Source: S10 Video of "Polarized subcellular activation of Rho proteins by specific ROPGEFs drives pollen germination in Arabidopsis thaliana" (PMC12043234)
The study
ROPGEFs (GEFs) activate ROP GTPases, which are involved in polar cell growth. The authors film fluorescently tagged GEFs in living pollen grains germinating in vitro, and use mutants, truncations and domain swaps to ask what individual GEFs and their parts do.

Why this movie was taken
It belongs to the domain-swap experiments. The variable C-terminal domain of GEF12 was replaced by that of GEF8, and the chimera was expressed from a GEF12 promoter fragment in gef8-cΔ1 mutant pollen. It carries the yellow fluorescent protein mCitrine at its N-terminus, so the yellow signal reports where the chimeric protein is. One panel shows one pollen grain on solid germination medium, by confocal microscopy. Frames are 30 s apart; the printed clock runs from -15.0 to 5.0 min, relative to a reference time point set by the authors. Scale bar 10 µm.

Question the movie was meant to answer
How is the chimeric protein distributed in the pollen grain over time, does that distribution change, and if so where and when relative to any change in the grain's shape?

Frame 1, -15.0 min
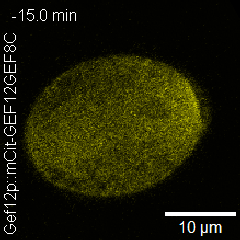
The pollen grain is a vegetative cell carrying two sperm cells inside a tough wall. To germinate, it must choose one patch of plasma membrane and push a tube through the wall there. In pollen and other tip-growing cells, ROP GTPases organise such a patch: GEFs load them with GTP through the catalytic PRONE domain, and active ROP directs actin and secretion to that site. The flanking GEF termini vary, and the C-terminus can regulate activity and binding to partners such as receptor-like kinases. The swap asks whether GEF8's C-terminus is enough to give GEF12 a particular location, in pollen whose own GEF8 is mutated.

At this point the grain is ungerminated, an oval about 25 by 20 µm with no tube. The chimera is mostly spread through the cytoplasm, with weaker patches where organelles or nuclei probably exclude it. It is not uniform, however: one end already holds more protein, as a broad cortical cap that is strongest along the cell edge and fades inward. That suggests polarity before outgrowth, though thicker cytoplasm there could contribute. The faint rim outside the cap may be wall or out-of-focus signal. Whether the cap persists, and whether a tube emerges there, remains open.

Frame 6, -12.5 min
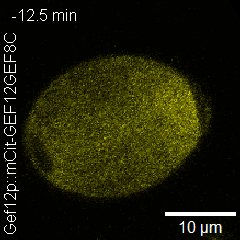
The grain keeps its polarity without growing: the chimera stays enriched at the same end for the full 2.5 minutes, while the outline there remains smooth, with no bulge. Cytoplasmic proteins can mix across a cell this size within seconds to minutes, so a lasting bias probably means the protein is repeatedly retained there, or that accessible cytoplasm is kept thicker there. The cap is not tightening into a membrane patch. Its cortical edge is less distinct now and the enrichment grades several micrometres inward, so much of this pool is probably cytoplasmic or on vesicles near the cortex rather than firmly membrane-bound.

At the opposite end, a chimera-poor pocket appears just inside the edge and widens into a crescent. A vacuole or other organelle moving into the focal plane would exclude the protein this way; local retraction of the cytoplasm from the wall is less certain. Interior contents are therefore rearranging, which keeps uneven cytoplasm a live alternative for part of the cap.

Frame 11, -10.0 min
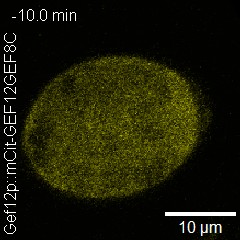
The grain loses most of its polarised pool without germinating. The chimera stays at nearly twice the level of the rest of the grain until about -12.0 min, is clearly falling by -11.5 min, and is down to roughly 1.4 times that level by -11.0 min. By -10.0 min only a modest, shallower band lines the cortex at that end, and the outline there is still smooth. The accumulation is therefore labile: any binding at this site is probably weak or intermittent, or the cap partly reflected cytoplasm that has since moved. Signal in the rest of this optical section does not rise as the cap falls, so the protein either diluted through the whole cell volume or moved out of the plane.

Reorganisation of the interior favours a cytoplasmic contribution. The chimera-poor crescent at the opposite end rounds into a pocket a few micrometres wide, probably a vacuole or other organelle, and fainter poor areas appear inside the grain, including behind the cortical band and, by -10.0 min, along one flank. Streaming could produce both changes, though a small focus shift could too. The remaining band could be the start of a tighter cortical domain or just cytoplasm squeezed between organelles and membrane; its persistence would help separate these.

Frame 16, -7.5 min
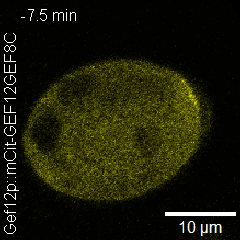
The grain now concentrates the chimera into a thin cortical patch, the first sign here of a defined membrane domain. Until about -8.5 min only the weak, diffuse band persists at this end; a faint line appears along the edge at -8.0 min, and by -7.5 min the protein lines about 4 µm of the cell edge, on one shoulder of the former cap, with a few bright spots along it. The edge brightens while the cytoplasm behind it does not, so thicker cytoplasm explains it poorly; recruitment to the plasma membrane is more likely. In other polarised cells, GEF-ROP positive feedback can build a patch this abruptly. The spots could be membrane clusters or docked vesicles. The grain also shifts slightly in the last 30 seconds, so a focus change may have sharpened the line, and its stability is untested.

The cell edge there shows no bulge and looks slightly flattened, so recruitment precedes visible outgrowth. Meanwhile the opposite pocket grows into a clear oval about 4 by 6 µm, probably a vacuole, and a second pocket widens along one flank. A smaller chimera-poor body about 3 µm across comes into view behind the exit end near -9.0 min and persists. The interior is thus still reorganising.

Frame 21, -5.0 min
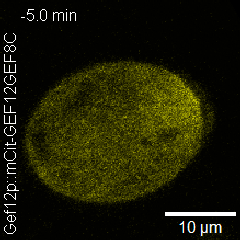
The grain keeps its cortical patch and rebuilds a polarised pool behind it. The chimera along that edge does not fade: the lined stretch widens from about 4 µm to roughly 8 µm by -6.0 min and stays near its peak level through -5.0 min. What is lost is contrast. From about -7.0 min the cytoplasm behind the edge fills with chimera, and by -5.0 min a broad zone reaches about 6 µm inward at nearly twice the level of the rest of the grain, so only slight extra signal shows at the edge and the bright spots no longer stand out.

The order, edge first and deeper pool afterwards, is what recruitment of vesicles or cytoplasm to an already marked membrane site would give, though one episode cannot prove it. Return to this end after the earlier loss suggests that the cell retains a positional cue there, such as a membrane partner or actin-guided delivery, while the protein itself exchanges freely. In wild-type Arabidopsis pollen, vesicle-associated ARO1 also peaks transiently beneath the future exit site in the minutes before germination (PMC4404733). Streaming could still bring in organelle-poor cytoplasm here: the opposite pocket shrinks after about -6.0 min, and a chimera-poor body borders the cap. The cell edge still has no clear bulge, so this second accumulation also precedes visible outgrowth.

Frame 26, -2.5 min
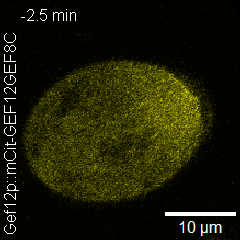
The grain holds its polarised pool steady at one end while its interior keeps moving, which favours local retention of the chimera over a chance arrangement of organelles. From -4.5 to -2.5 min the pool stays at about twice the level of the rest of the grain and reaches several micrometres inward, with no collapse like the one near -11 min. Over the same time the chimera-poor body beside it, probably a vacuole or nucleus, shifts several micrometres toward the grain centre and becomes more diffuse. The opposite pocket fades, while the pocket along the far flank, present since about -10 min, persists. Even so, organelle-poor cytoplasm gathering at this end could still contribute; a free cytoplasmic marker would be needed to exclude it.

Chimera also continues to line the flattened shoulder, as a thin, uneven edge that weakens slightly, consistent with a small membrane-associated fraction exchanging with the larger pool behind it. The cell edge there still shows no bulge, so polarity continues to precede visible outgrowth.

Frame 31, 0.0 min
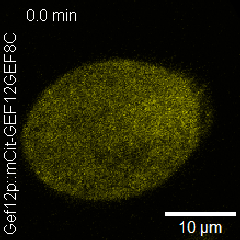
The grain loosens its polarised pool just as its edge shows a first, marginal hint of outgrowth. The pool holds at about twice the level of the rest of the grain until -1.5 min, then falls to about 1.6 times by 0.0 min and becomes a diffuse zone several micrometres deep. The line of chimera along the shoulder goes first: it is weaker by -2.0 min, shrinks to one short bright stretch beside the shoulder near -1.5 min, and has gone by -0.5 min. The membrane-associated fraction is therefore still transient, and this cell shows no steadily maturing GEF domain.

Signal in the rest of the grain rises by nearly a tenth as the pool falls, while the chimera-poor pockets near the opposite end fade. This time the protein is probably spreading back through the cytoplasm, helped by mixing, rather than only leaving the optical plane.

The formerly flattened shoulder looks fuller from -0.5 min, by about half a micrometre. Turgor could be pushing out a yielding wall there, but a small focus shift could produce the same look and also blur the cortical line; faint signal beyond the edge at this end has been present throughout and is not evidence of a bulge. If it is a bulge, recruitment peaked before it.

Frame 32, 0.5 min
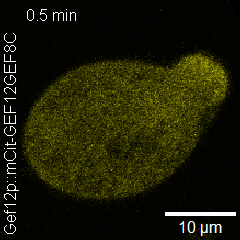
The grain germinates: within 30 seconds a rounded bulge about 8 µm wide pushes out roughly 5 µm at the polarised end. That is at least 10 µm per minute, about twice the 5.3 µm per minute reported for elongating Arabidopsis tubes (PMC4809301), so turgor probably forced out a suddenly yielding wall, with steady secretion-driven tip growth still to follow. Neither turgor nor the wall is reported here. The bulge emerges centred on the shoulder the chimera had lined, and is about as wide as that lined stretch, so the earlier accumulation did mark the exit site, and the marginal fullness at 0.0 min now looks more like early yielding than a focus shift.

The chimera fills the bulge at about one and a half times the level in the grain and is densest in its outer 2–3 µm, as an uneven cap beneath the dome, while the zone left behind in the grain flattens. Cytoplasm flowing outward could carry protein there, but enrichment toward the dome over the bulge base hints at apical retention. No sharp membrane line is visible, so stable membrane binding remains unproven.

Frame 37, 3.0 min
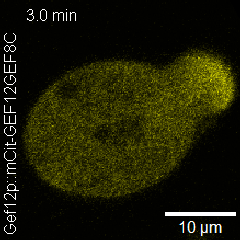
The young tube stops lengthening but strengthens its polarity. The bulge gains about 1 µm in length and swells to nearly 10 µm wide by 1.0 min, mostly on the side away from the notch, and then its size in this plane stays constant. This fits a turgor-driven burst that has eased, with sustained tip growth not yet established. It need not be a defect: wild-type Arabidopsis tubes also begin as a round, slowly growing bulge for roughly the first 12 minutes, while ARO1-labelled vesicles gather at its far end (PMC4404733).

The chimera keeps building up during this pause, from about 1.6 to 1.8 times the grain level between 1.0 and 3.0 min, most of it after 2.0 min, when a brighter zone 3–4 µm deep forms under the dome. Its peak shifts from the part of the dome nearest the notch toward the distal flank. Because accumulation continues after expansion ends, outward bulk flow alone explains it poorly. Apical retention or delivery is likelier, although organelle-poor, vesicle-rich cytoplasm could also contribute. The signal still grades inward without a crisp membrane line, so much of the pool is probably cytoplasmic or vesicle-associated.

In the grain, a chimera-poor pocket reappears near the wall, and the central chimera-poor body present since before germination becomes clearer and elongated. Nuclei or sperm cells, which would exclude a cytoplasmic protein of the vegetative cell, are as likely as vacuole.

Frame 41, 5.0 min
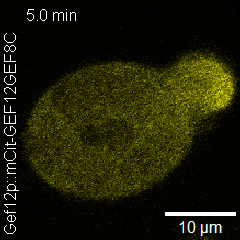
The germinated grain keeps its chimera polarised while the tube stays paused. From 3.0 to 5.0 min the tip does not measurably advance, so steady tip growth is still not visible. The bulge's chimera content rises a little further until about 3.5 min and then levels off at about twice the grain level, while its distribution keeps shifting: the flank away from the notch climbs to nearly three times the grain level, and the notch side does not change. Such asymmetry could foreshadow a turn in growth, since active ROP1 shifts sideways before Arabidopsis tubes turn (PMC5698331), but no turn follows here. The flank signal fills the outer 3 µm almost evenly rather than tightening into a line at the edge, so membrane binding remains unproven.

In the grain, the pocket near the wall fades by 5.0 min while the central chimera-poor region, often two-lobed and about 8 by 3 µm, drifts about 2 µm away from the tube. It could be vacuole or the nuclei and sperm cells; in wild type the sperm cells enter the tube only after rapid tip growth begins (PMC4404733).

Overall, the chimera marked the exit site in fluctuating episodes before germination, then stayed enriched in the new tube. In the companion film of unswapped GEF12, one grain shows no comparable pool at its exit site beforehand. That is consistent with GEF8's C-terminus supplying targeting information, but single grains cannot prove it.

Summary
Pollen germinates when the vegetative cell commits one patch of its cortex to outgrowth. In pollen generally, GEFs activate ROP there, and ROP directs actin and secretion; this movie reports only the chimera's location.

The ungerminated grain already holds a broad pool of chimera at one end at -15.0 min. That pool largely disperses between about -12.0 and -11.0 min. A thin cortical patch starts at the same end at about -8.0 min, is clear at -7.5 min, and widens from about 4 to 8 µm while a broad pool rebuilds behind it. The pool then holds at about twice the level of the rest of the grain from -4.5 to -1.5 min. It loosens by 0.0 min, after the cortical line has faded. Meanwhile chimera-poor bodies, probably vacuoles or nuclei, shift through the interior.

By 0.5 min a bulge about 8 µm wide and 5 µm long has emerged at this site, probably driven by turgor through a suddenly yielding wall. It reaches its final size by 1.0 min. The chimera then concentrates further beneath the dome, to about twice the grain level by 3.5 min, and at 5.0 min it is strongest on the flank away from the notch.

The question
The movie answers this clearly for timing and place, but only partly for mechanism. The chimera is mainly cytoplasmic, yet it accumulates repeatedly at the end where the tube emerges, well before any shape change (-15.0, -7.5, -5.0 and -2.5 min). The second episode lines the very shoulder from which the bulge emerges. The accumulation is unstable, being weak at -10.0 min and diffuse at 0.0 min. The bulge is unmistakable at 0.5 min, and the new tube keeps an apical enrichment through 5.0 min.

Stable membrane binding is not shown, and uneven cytoplasm could contribute without a free-fluorophore control. In companion films, unswapped GEF12 shows no comparable pool at its exit site before germination, whereas full-length GEF8 shows similar transient cortical patches. That fits a role for GEF8's C-terminus. However, a GEF8 lacking its C-terminus still gathers a modest broad cap before its tube emerges, so the broad pool may not depend on that domain alone. These are one grain each, so the cause remains unproven.

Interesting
1. The polarised pool disperses and returns to the same end, edge first and deeper pool second. The cell may keep a positional cue, such as a receptor-like kinase, while the GEF exchanges; vesicle-associated ARO1 also peaks and fades beneath the exit site before wild-type germination (PMC4404733), so the fluctuation may belong to the whole secretory system. I am fairly sure of the fluctuation, less of the cause. Imaging the chimera with free cytoplasmic fluorophore, a vesicle marker and an active-ROP reporter in many grains, plus photobleaching, would test this.

2. The chimera spreads just before emergence, and the tube bursts out at 10 µm per minute or more, then pauses. Wall yielding may set the moment of exit, after polarity has marked the site. The pause may be the normal slow bulging phase of Arabidopsis tubes (PMC4404733). The burst is clear; its link to the dispersal is a guess from one event. Faster volumetric imaging with wall and calcium reporters, under altered osmolarity, would test it.

3. The cap moves off-centre in the paused tube. It could predict the next growth direction, as active ROP1 does before tubes turn (PMC5698331), or reflect a tilted tip or uneven cytoplasm. My confidence is low. Longer z-stack movies could compare cap position with later turning.

